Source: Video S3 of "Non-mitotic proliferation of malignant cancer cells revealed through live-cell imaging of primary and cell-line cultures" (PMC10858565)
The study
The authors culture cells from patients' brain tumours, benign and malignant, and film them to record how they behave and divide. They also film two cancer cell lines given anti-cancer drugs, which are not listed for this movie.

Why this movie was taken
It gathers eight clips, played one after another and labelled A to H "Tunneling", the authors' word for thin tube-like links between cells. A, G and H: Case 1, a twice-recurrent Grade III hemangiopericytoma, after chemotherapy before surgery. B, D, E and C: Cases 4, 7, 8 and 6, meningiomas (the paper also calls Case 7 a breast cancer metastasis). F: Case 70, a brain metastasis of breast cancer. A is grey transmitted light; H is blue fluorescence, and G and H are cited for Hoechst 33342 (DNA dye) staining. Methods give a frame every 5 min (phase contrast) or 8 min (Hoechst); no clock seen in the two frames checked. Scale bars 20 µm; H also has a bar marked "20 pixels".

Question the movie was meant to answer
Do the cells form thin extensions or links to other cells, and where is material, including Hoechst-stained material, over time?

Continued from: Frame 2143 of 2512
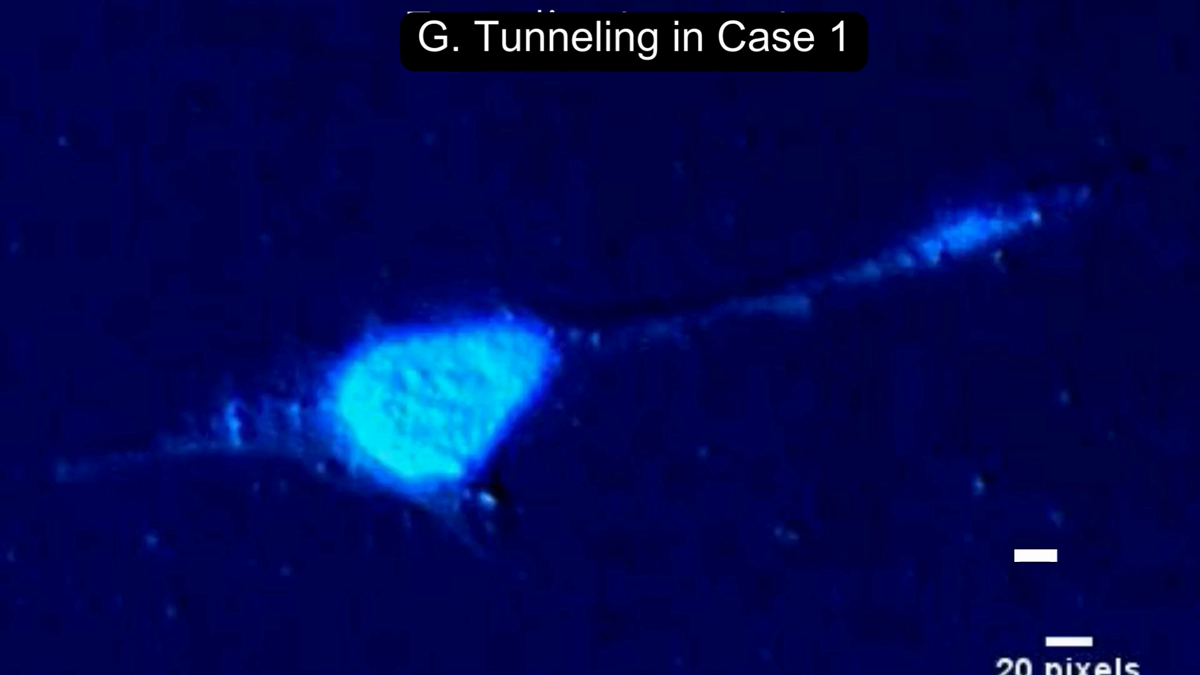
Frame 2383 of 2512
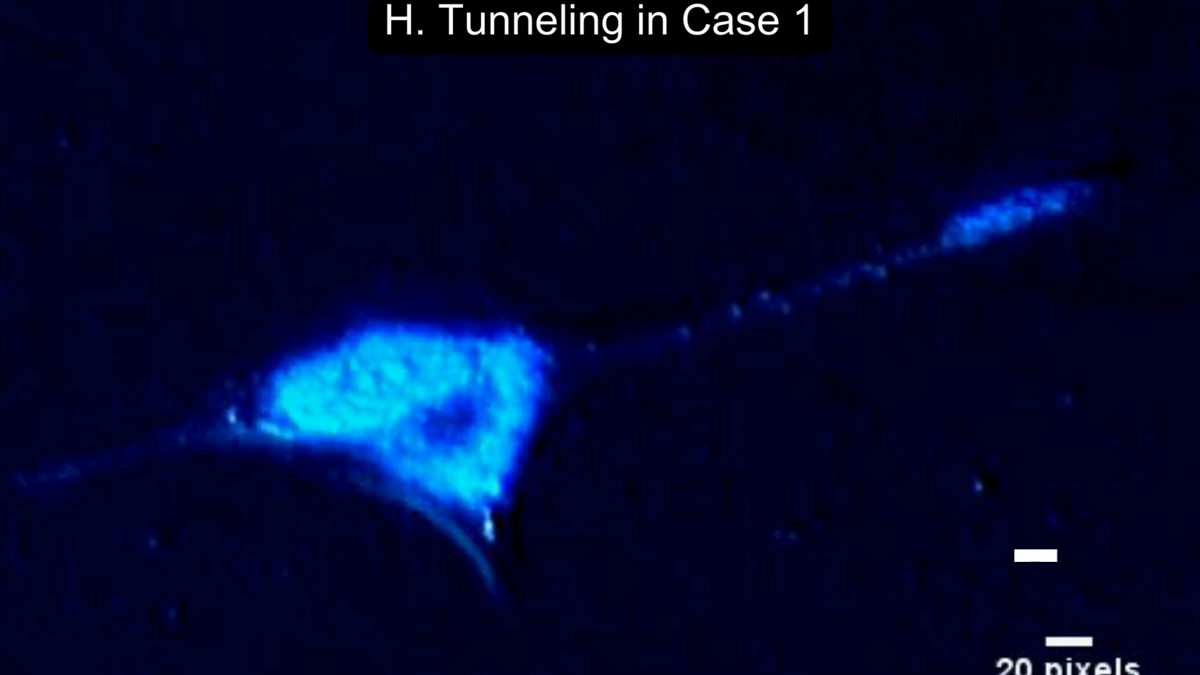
The hemangiopericytoma cell spreads toward its broader process while trying, then taking back, its long arm. The arm's tip advances by about 35 µm over the first half of this interval, then withdraws by nearly the same amount, probably as actin-driven extension gives way to tension. It meets no visible partner. The stained swelling moves outward with this advance and becomes a terminal club, while the smaller stained stretch thins into puncta along a straighter arm. Its loose, granular form favours vesicles or an organelle-rich tip over a DNA fragment. Material has redistributed within one cell, with no delivery to another.

The body pushes about 30 µm the opposite way, compressing the cross-ribs at its margin and supporting folds or ruffles, while its lower edge curves between anchors. As it spreads, a dark hollow opens gradually, perhaps a vacuole, thinned cytoplasm or a weakly stained nucleus. Dark shadows beside bright structures suggest transmitted light may contribute, so brightness cannot map DNA alone.

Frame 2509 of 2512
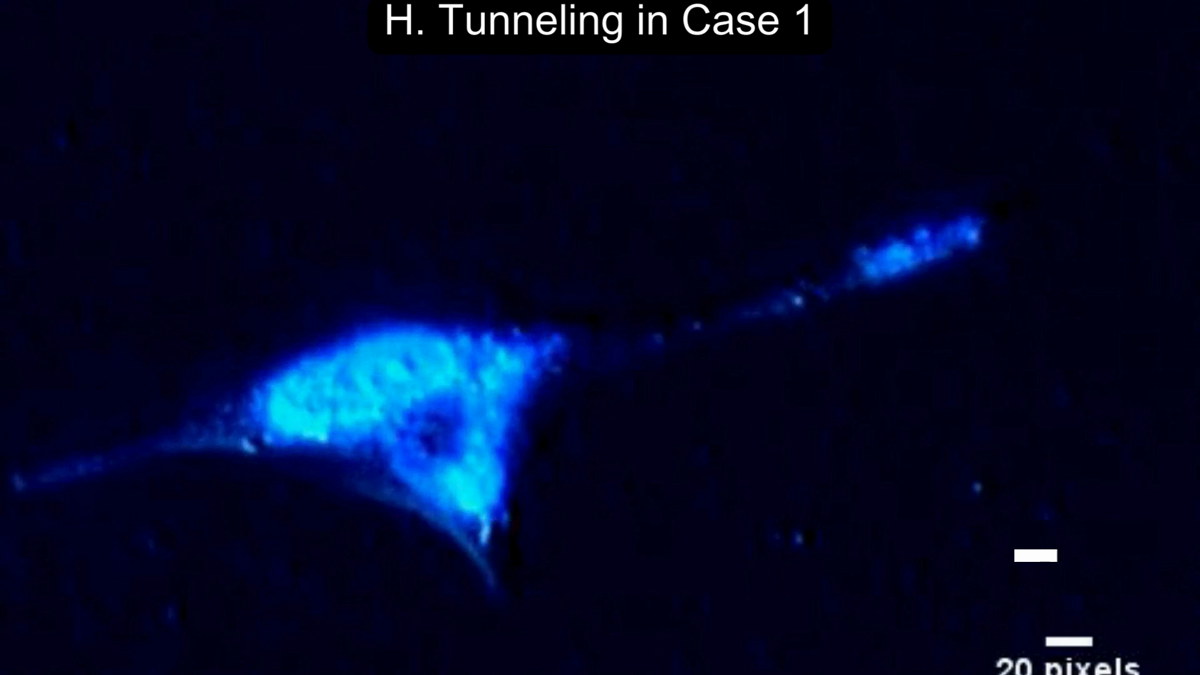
The hemangiopericytoma cell takes back its long arm before reaching any partner. The tip withdraws roughly 50 µm in small, uneven steps with no sudden snap, so its adhesions are probably releasing gradually under actomyosin tension rather than failing all at once. The club retreats with the tip, nearly keeping its granular form and length. That weakens my idea of cargo carried outward along the arm: the swelling behaves more like the tip's own organelle-rich cytoplasm. Fainter puncta move much less, so the club closes the distance to them.

The body stays anchored. Its corner at the arm's base draws into a granular point, its side curves inward, and signal fills the start of the opposite process, as if cytoplasm were being pulled or spreading into both. The dark hollow persists, still of uncertain identity.

At the movie's end, this clip shows material moving within one cell, but no intercellular link or transfer of Hoechst-stained material.

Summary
These tumour cells repeatedly extend, anchor and withdraw long arms, probably through actin-driven protrusion, adhesion and myosin tension, with microtubules supporting the longest. No clock is shown, so times are frame numbers. Lengths are approximate: the added scale bar has the same screen length in the clips checked, and in G it disagrees about 1.7-fold with that clip's own labelled bar.

- Hemangiopericytoma (A, 1–415): the central cell makes temporary contacts, including a link of about 200 µm that breaks, briefly re-forms and parts; one drawn-out arm keeps its contact longer.
- Meningioma (B, 421–631): a stretched arm reaches or passes close to another process, then breaks into remnants.
- Meningioma (C, 637–1231): a neighbour contacts the central cell, rounds up and divides into two spreading daughters; a branched arm carries dark material outward to a fork; a migrating cell leaves a thick tail.
- Case 7 (D, 1237–1447): a strand of about 55–80 µm survives as its cell reverses direction.
- Case 8 meningioma and Case 70 metastasis (E, F; by 1765–1819): strands span gaps as cells part, while Case 70's club-ended arms form and withdraw by retraction.
- Hemangiopericytoma with Hoechst (G, H; 1825–2509): one link is lost and its swelling disperses into puncta; another cell extends an arm, then retracts it without reaching a partner.

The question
The movie answers partly. The cells clearly form thin extensions (frames 1, 637, 2143), and apparent links include the long arm in A (about 231–261), the strand in D (1237–1447), the faint strand in F (1666–1819) and the process in G (1825). Some form by outgrowth, others as cells separate or migrate; both routes are known for tunnelling nanotubes (PMC13237313). Open channels are not shown, and many arms look broader than the sub-micrometre, substrate-free nanotubes described there.

Material moves within arms: the dark train in C (886–1231) and the stained club in H (2143–2509), which probably travels with the tip itself. In G (1825–2137), stained material disperses into puncta that fade or stay in the gap. I saw no delivery into a second cell, and the stained material cannot be identified as DNA.

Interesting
1. Two-way, stop-start movement in a branched arm (C, 886–1231). A dark bead and a larger swelling first slide toward each other, then separate, move outward together, stall, and later reach the next fork while the arm behind them thins. Microtubule motors or a travelling cytoplasmic bulge could move them. I am fairly sure of movement, but not of mechanism or contents. Label mitochondria, lysosomes and membrane, then wash in nocodazole or a motor inhibitor.

2. A durable, tension-bearing strand (D, 1237–1447). It outlasts two reversals and keeps its swelling near one cell. It could be a tether supplied with extra membrane, or a remnant of division. I am confident it persists, but unsure of its origin. Cut it with a laser to measure recoil, label actin and midbody proteins, and test continuity by photoactivating a cytosolic dye.

3. Hoechst-channel signal filling the cytoplasm (G, H; 1825–2509). An oval outline or dark hollow sits within bright bodies. This could reflect lysosomal dye, autofluorescence, dying cells or mixed transmitted light. I am confident the signal is not only nuclear, but unsure why. Compare unstained cells, fluorescent histone, a lysosome marker and DNase-treated fixed cells at unsaturated exposure.

